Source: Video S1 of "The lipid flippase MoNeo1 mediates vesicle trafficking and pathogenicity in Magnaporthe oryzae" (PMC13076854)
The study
The authors study MoNeo1, a predicted P4-ATPase flippase (an enzyme that moves phospholipids across membranes), in the plant-pathogenic fungus Magnaporthe oryzae. They delete its gene, tag the protein, and examine growth, infection, lipid content and the location of the protein in living cells.

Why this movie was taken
It is part of the basic description of where the protein is in living cells. A vegetative hypha expresses MoNeo1 fused to GFP (green) under its native promoter. Green shows only the tagged protein; no other marker is visible. There is a single panel, with no drug or stress treatment mentioned. The exact host strain and microscope settings for this movie are not stated. The printed clock runs from 0.073 s to 58.971 s over 57 frames, so about 1.05 s per frame if evenly spaced. Scale bar 5 µm.

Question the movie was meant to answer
How is MoNeo1-GFP distributed in a growing-stage (vegetative) hypha, and does that distribution change, if at all, over about a minute?

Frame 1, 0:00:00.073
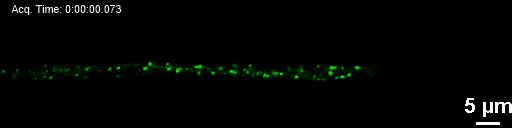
The hypha carries MoNeo1 on many small, separate membrane compartments rather than in one continuous membrane. A hypha is a tubular cell that grows at its tip, fed by vesicles that the secretory pathway sends forward along the cytoskeleton, while endosomes recycle membrane. P4-ATPases use ATP to move phospholipids from the lumenal or outer leaflet to the cytosolic one, creating an asymmetry that helps membranes bud and recruit trafficking proteins. In budding yeast, the related Neo1 works at Golgi and endosomal membranes [PMC8514546], and filamentous fungi such as Aspergillus nidulans keep their Golgi cisternae unstacked and scattered [PMC5880334]. Because native-promoter MoNeo1-GFP reports only the protein, the movie can test where it sits and whether its carriers move within a minute, but not lipid flipping itself.

At the start, bright puncta, mostly 0.5–0.7 µm across with a few of about 1 µm, lie along this roughly 3 µm wide hypha, many near the cell edge, over a weaker, patchy signal. About 50 to 60 µm behind the apparent apex they thin out, and weak signal runs for some 5 µm as a thin strand along one edge only, perhaps cytoplasm squeezed beside a vacuole. No plasma-membrane outline appears. Near the end, probably the apex unless the hypha leaves focus, bright puncta give way to faint signal over the last 3 µm or so, with no strong apical cap. The pattern fits dispersed Golgi or endosomes, but without a second marker their identity remains a guess, and one frame cannot show motion.

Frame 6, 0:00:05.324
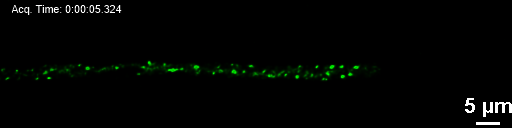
Individual MoNeo1 compartments shift and change shape while the overall distribution holds, so over five seconds the hypha keeps the protein on a scattered, locally mobile set of membranes. Midway along the hypha, two bright bodies about 2 µm apart draw together over roughly four seconds, mainly because one moves back from the tip, and end as a single elongated body. This could be docking, fusion or simple overlap within the optical section. A smaller neighbour moves about 1 µm tipward in the first two seconds, then can no longer be followed with confidence. Many other puncta, including several near the apex, barely move.

This mix suggests brief cytoskeletal transport or jostling by cytoplasm rather than bulk flow, which would carry all compartments the same way. Some of the largest bodies briefly show a centre about a tenth dimmer than their rim, as expected if MoNeo1 sits on the membrane of a cisterna or endosome, but this is close to the resolution limit. Still no plasma-membrane outline or apical cap forms.

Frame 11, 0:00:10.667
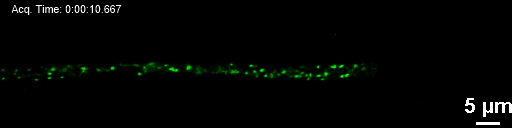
The hypha still holds MoNeo1 on a scattered set of compartments, most kept in place while a few make short, independent moves. The elongated body formed earlier stays together for these five seconds, bending and changing outline but barely travelling. That makes chance overlap less likely and favours tethering or fusion.

Just ahead of it a second encounter takes place. A small punctum moves about 0.7 µm tipward by 8.5 s, while the next large body creeps back from the tip, then covers roughly 1 µm in about a second. By 9.6 s the two have met, and only one bright body remains where the punctum had been, so they have merged, docked or come to overlap. Converging from opposite sides, they cannot both be carried by one current. A punctum at the opposite cell edge slips back nearly 1 µm and returns. Such stop-and-go and reversing steps, beside stationary neighbours, suggest brief motor-driven pulls on locally anchored membranes, though cytoplasmic jostling could produce the smaller ones. One bright edge body fades into weaker, diffuse signal, probably from leaving the optical section.

The apical group keeps its arrangement, and MoNeo1 does not shift to the tip or plasma membrane.

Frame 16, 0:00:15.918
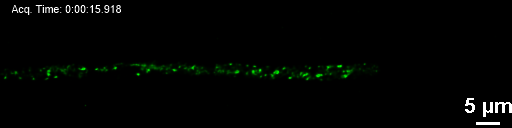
The hypha now divides its MoNeo1 compartments as readily as it gathered them earlier. The joined body midway along separates within about two seconds: its rear lobe moves back by roughly 1 µm, then is lost among dimmer membranes, while the front lobe stays nearly in place. This weakens my earlier leaning toward fusion and makes reversible docking or close overlap more likely, although fission after a brief fusion remains possible.

The next large body tipward stretches to about 2 µm, and its brightest part ends roughly 1 µm nearer the tip, leaving weaker fragments behind. A pull on a membrane tubule could do this, as could two overlapping compartments parting. The punctum at the opposite edge hardly moves, so no shared flow carries them all.

Bright bodies give way to a weaker mesh in two stretches in particular. Signal 3 to 12 µm behind the apex falls by nearly a fifth in these five seconds, and signal around these parting bodies also drops, while most stretches in between hold steady. Uniform bleaching would dim the whole hypha. Either compartments are dispersing there, or those parts are tilting out of focus, which would exaggerate the apparent splitting. Along the hypha, the punctate distribution persists without an apical cap.

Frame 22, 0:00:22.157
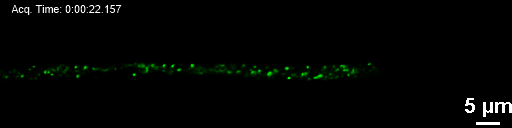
MoNeo1 compartments keep remodelling in place, and the few real displacements stay short. Behind the apical group, one large body lengthens from roughly 1.3 to 1.8 µm without its centre advancing, as a deforming cisterna or tubule might, although close neighbours could merge optically. A cluster just behind it breaks into dimmer pieces by about 18 s, then brightens together again at nearly the same position by 20 s. That supports separate membranes regrouping around a local anchor, or rocking in and out of the optical section, more than lasting fusion or fission.

Nearby, one edge punctum brightens and moves about 0.8 µm tipward before halting, while the large body behind it slips back about 1.5 µm and leaves a dimmer piece near its old position. Opposing steps a few micrometres apart, beside nearly stationary puncta, again argue against shared flow.

A faint punctum creeps about 1 µm tipward along the edge within the last 3 µm of the hypha and brightens, so single MoNeo1 compartments can enter the apical zone. One compartment is not an apical cap. The tip shows no measurable advance, and no plasma-membrane outline forms.

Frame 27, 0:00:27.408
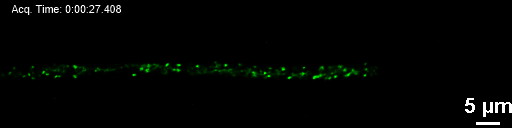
The hypha again splits and rejoins MoNeo1 membranes in place. The elongated body behind the apical group first stretches backward to roughly 2.5 µm with a thin rear, then by 24.3 s appears as two bodies about 1.5 µm apart. They stay separate for about two seconds, then look bridged by 27.4 s, close to where they began. The tapering fits a tubule under tension, so what I called a deforming cisterna may be two linked or tethered compartments. A dim bridge, or overlap in the optical section, cannot be excluded.

Several puncta along one cell edge, including the apical one, creep back 0.7–0.8 µm while inner bodies hold position. Farther back along the same edge, 38 to 45 µm behind the apex, three other puncta do the reverse and advance 0.6–1.2 µm in the same seconds. One current along this side cannot explain both, so motors pulling locally in either direction, or separate small eddies, are likelier.

Three separate puncta now lie across the hypha near the apex. Two gained signal there, probably by moving into focus or short transport, but they form no continuous cap, and the tip does not measurably advance.

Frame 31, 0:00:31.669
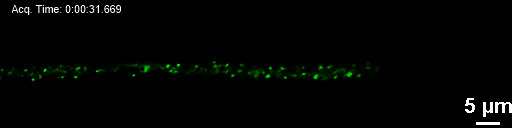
MoNeo1 membranes now compact as well as stretch. The elongated body behind the apical group shortens from about 2.4 µm to roughly 1 µm within three seconds, shrinking toward its rear end while dimmer fragments fade on its tipward side. The next body tipward contracts similarly. The first shows a slightly dim centre at 30.6 s, which would fit MoNeo1 lying on the limiting membrane or rim rather than in the lumen, but it is shallow and brief, and the second never shows an enclosed one. A tubule may have retracted or curled round, or a separate front compartment may have left focus. A flat disc simply turning face-on would not lose length this way. The shape does not settle whether these are Golgi cisternae or endosomes.

The row of apical puncta breaks up: its edge member moves back about 1.4 µm over three seconds, while another on the same edge only wavers. On the opposite edge, the puncta that had been creeping back now stay within about half a micrometre, so that drift has ended. MoNeo1 forms no apical cap, and the tip shows no measurable advance.

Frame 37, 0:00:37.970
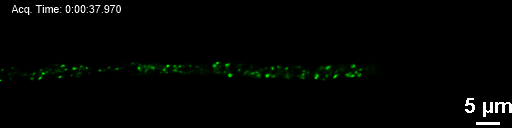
The hypha treats neighbouring MoNeo1 compartments differently: one body stays compact while another, about 7 µm nearer the tip, loosens. The rear one, probably the body that contracted earlier, keeps its roughly 1 µm size and its place for six seconds, which suggests anchoring. The apical body holds its general position but spreads from about 1 µm to a lobed mesh with several dim gaps by 36 to 37 s, then to a broken strip about 2 µm long. A fenestrated cisterna opening out could look like this, as could a cluster of small membranes separating or tilting through the optical section.

About 30 µm behind the apex, an edge body sits still until 33.8 s, appears about 1.4 µm farther back one second later, then returns more than halfway by 38 s and brightens. A motor pull released against a tether would do this; exchange of two neighbours in focus could mimic it. Farther back, a lone punctum that has kept its place at one edge since the first ten seconds fades away between 31.7 and 38 s with no compartment near enough to merge with, so it left the optical section or lost its MoNeo1. A large bright body beside it disperses into dimmer puncta. Still, MoNeo1 forms no apical cap or plasma-membrane outline.

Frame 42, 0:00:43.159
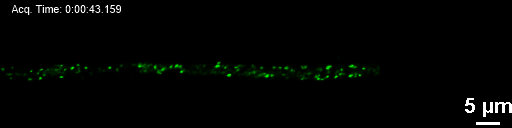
Farther back, about 40 to 50 µm behind the apex, the hypha reorganises MoNeo1 membranes just as actively, so this remodelling is not special to the tip. A loose group of puncta along one cell edge gives way by 41 s to a rounded body about 1 µm across whose centre is slightly dimmer than its rim, a faint ring. It flattens at 42 s and becomes an open, lobed arc by 43 s. A dim centre held for two frames suits one curved or fenestrated membrane, or a swollen endosome, but it is only about a tenth dimmer than the rim, and two or three small compartments converging and then parting would look much the same.

A small punctum beside the ring and a brightening one at the opposite edge barely travel, so the change is local. Toward the rear, a faint mesh gives way to brighter bodies; one seems to advance about 1.5 µm, then slip back, but its identity is uncertain.

The roughly 5 µm stretch just tipward stays poor in bright compartments, perhaps because a nucleus or vacuole fills it. MoNeo1 forms no apical cap, and the tip does not measurably advance.

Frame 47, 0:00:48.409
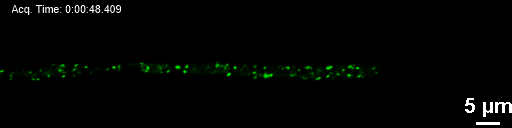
The hypha now resolves the faint ring 42 µm behind the apex into two MoNeo1 compartments, and one of them shows how fast a single move can be. The open arc becomes two bodies about 1 µm apart, which hold together until 45.3 s. The tipward one then appears roughly 1.6 µm farther forward a second later and slips back about half a micrometre by 48.4 s. Its partner hardly moves. This fits a brief motor pull on a membrane beside an anchored neighbour, although one punctum fading as another enters focus could mimic it. The sequence also weakens my reading of the ring as a single membrane: it may have been two docked compartments, or one that divided.

The partner that stays grows to about 1 µm and shows a slightly dim centre at 47.4 s that is not clear a second later, so a rim is possible but unproven. Just behind, a weak strand about 3 µm long runs along the cell edge at 44.2 s and grows patchier over the next second. It may be a short-lived tubule or merely aligned small membranes.

Small puncta sharpen faintly at the apex, but MoNeo1 forms no cap and the tip does not measurably advance.

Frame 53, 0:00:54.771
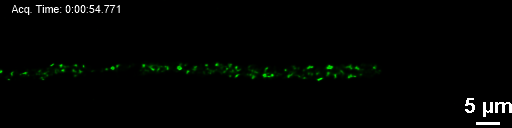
MoNeo1 membranes about 40 µm behind the apex now show both behaviours at once: one compartment persists in place while a neighbour divides. The ring noted earlier flattens, tilts and becomes lobed, yet is a rounded ring about 1 µm across again at 54.8 s, having shifted by only about half a micrometre. Its return after deforming supports one anchored, flexible membrane, such as a curved cisterna or endosome, over chance clustering. The small punctum beside it moves nearly 1 µm tipward in three seconds, then stalls.

About 10 µm closer to the tip, one edge body stretches at 49.5 s and is two by 50.5 s. One half stays while the other stops about 1.4 µm farther forward. Motor pull on a tubule or parting of two tethered compartments would both fit, and a brief third punctum appears between them at 52.7 s.

The sparse stretch gains an edge punctum at 50.5 s that then stays, plus weak inner signal, so it is less empty than I suggested. The apex remains without a cap or measurable advance.

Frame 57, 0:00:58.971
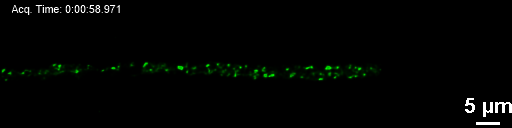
The hypha ends the minute with MoNeo1 still on scattered compartments that reshape within a second yet rarely travel far. The body about 41 µm behind the apex keeps a slightly dim centre in every remaining frame and shifts by less than half a micrometre, the best case here for one anchored, rimmed compartment. About 55 µm behind the apex, a rounded body roughly 0.9 µm across flattens to a short bar in place, as an anchored cisterna or endosome tilting or collapsing might. On its rear side, one punctum creeps back about 0.8 µm while an edge punctum advances about 1 µm and dims, so opposite steps a few micrometres apart again argue against shared flow.

Farther back, four puncta become a strip, a compact body, a branched mesh, then a compact body again, probably by membranes clustering reversibly or moving through focus.

No apical cap or plasma-membrane outline ever formed, although the last 3 µm now hold more separate puncta than at the start. Other M. oryzae hyphae extend about 0.8 µm per minute [PMC7098657]. The faint apical limit here ends 0.3–0.5 µm ahead of where it began, close to its frame-to-frame scatter, so slow growth is possible but not shown. Golgi or endosomal identity still needs a second marker.

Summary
The hypha keeps MoNeo1 on many separate internal membranes along its visible length, where a P4-ATPase could shape lipid asymmetry during trafficking; neither flipping nor cargo is visible here. From 0.07 s, MoNeo1-GFP marks puncta, mostly 0.5–0.7 µm, and bodies up to about 1 µm over a weaker mesh. Most stay near one place while changing shape within a second. Two bodies meet by 5.3 s, stay joined until about 10.7 s and part by 15.9 s, so reversible docking fits better than lasting fusion. An elongated body splits at 24.3 s, looks bridged at 27.4 s, and a body there compacts by 31.7 s. A faint ring at 41 s opens into two bodies by 44–45 s; the one that stays has a dim centre again by 54.8 s and keeps it to the end. Single moves reach 1–2 µm, often beside still neighbours or in opposite directions, even along the same cell edge. This suggests anchored membranes with brief motor pulls, although movement through the optical section could mimic many events.

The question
The movie answers this partly. It shows clearly that MoNeo1-GFP is punctate and dispersed, without a plasma-membrane outline or strong apical cap, and each frame holds about 35 to 50 bright puncta for the whole minute. The overall distribution persists while the detailed pattern is largely rearranged within 10 to 20 s. One modest change appears at the tip: the last 3 µm hold only faint signal at first, gain separate puncta from about 22 s, and carry nearly twice the signal by the end, still only a quarter of that just behind. Transport or a focus shift could cause this. The movie cannot identify the organelle or separate fusion from overlap. The absence of visible long runs fits Golgi cisternae, whose puncta in A. nidulans make short moves and are transient [PMC10275640], better than early endosomes, which in other fungi run long distances in both directions [PMC4148197, PMC5693997]; but one frame per second could miss fast, faint carriers, and slower endosomes remain possible. Growth is also uncertain: the faint apical limit ends about 0.3–0.5 µm farther forward, close to the measuring scatter, and the rate published for this fungus is about 0.8 µm per minute [PMC7098657].

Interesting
1. A few MoNeo1 bodies show dim centres, one of them repeatedly from 41 s to the end. They could be fenestrated Golgi cisternae or swollen endosomes, but the centres are only about a tenth dimmer than the rims, and the first such body came apart into two. Confidence is low to moderate that some are single rimmed membranes, low on identity. Test with Golgi and endosome markers, fast volumetric super-resolution imaging and immuno-electron microscopy.

2. MoNeo1 compartments step 1–2 µm beside stationary neighbours, sometimes oppositely (for example 22–27.4 s along one edge, and 45.3–46.3 s). This could mean intermittent motor pulls against tethers. Confidence is moderate that movement is local, low on motors. Test by tracking at higher frame rates with microtubule or actin depolymerisation, and in dynein or kinesin mutants.

3. A stretch roughly 50–60 µm behind the apex stays poor in bright compartments throughout. A thin strand of weak signal along one edge crosses its tipward half early on and is mostly gone by the end, leaving an abrupt transverse border about 50 µm back. A vacuole squeezing cytoplasm to one side, a nucleus or a septum might explain this, or the hypha may tilt out of focus there. Confidence is moderate in the sparseness, low in the cause. Test with nuclear, vacuolar and cell-wall stains in full z-stacks.

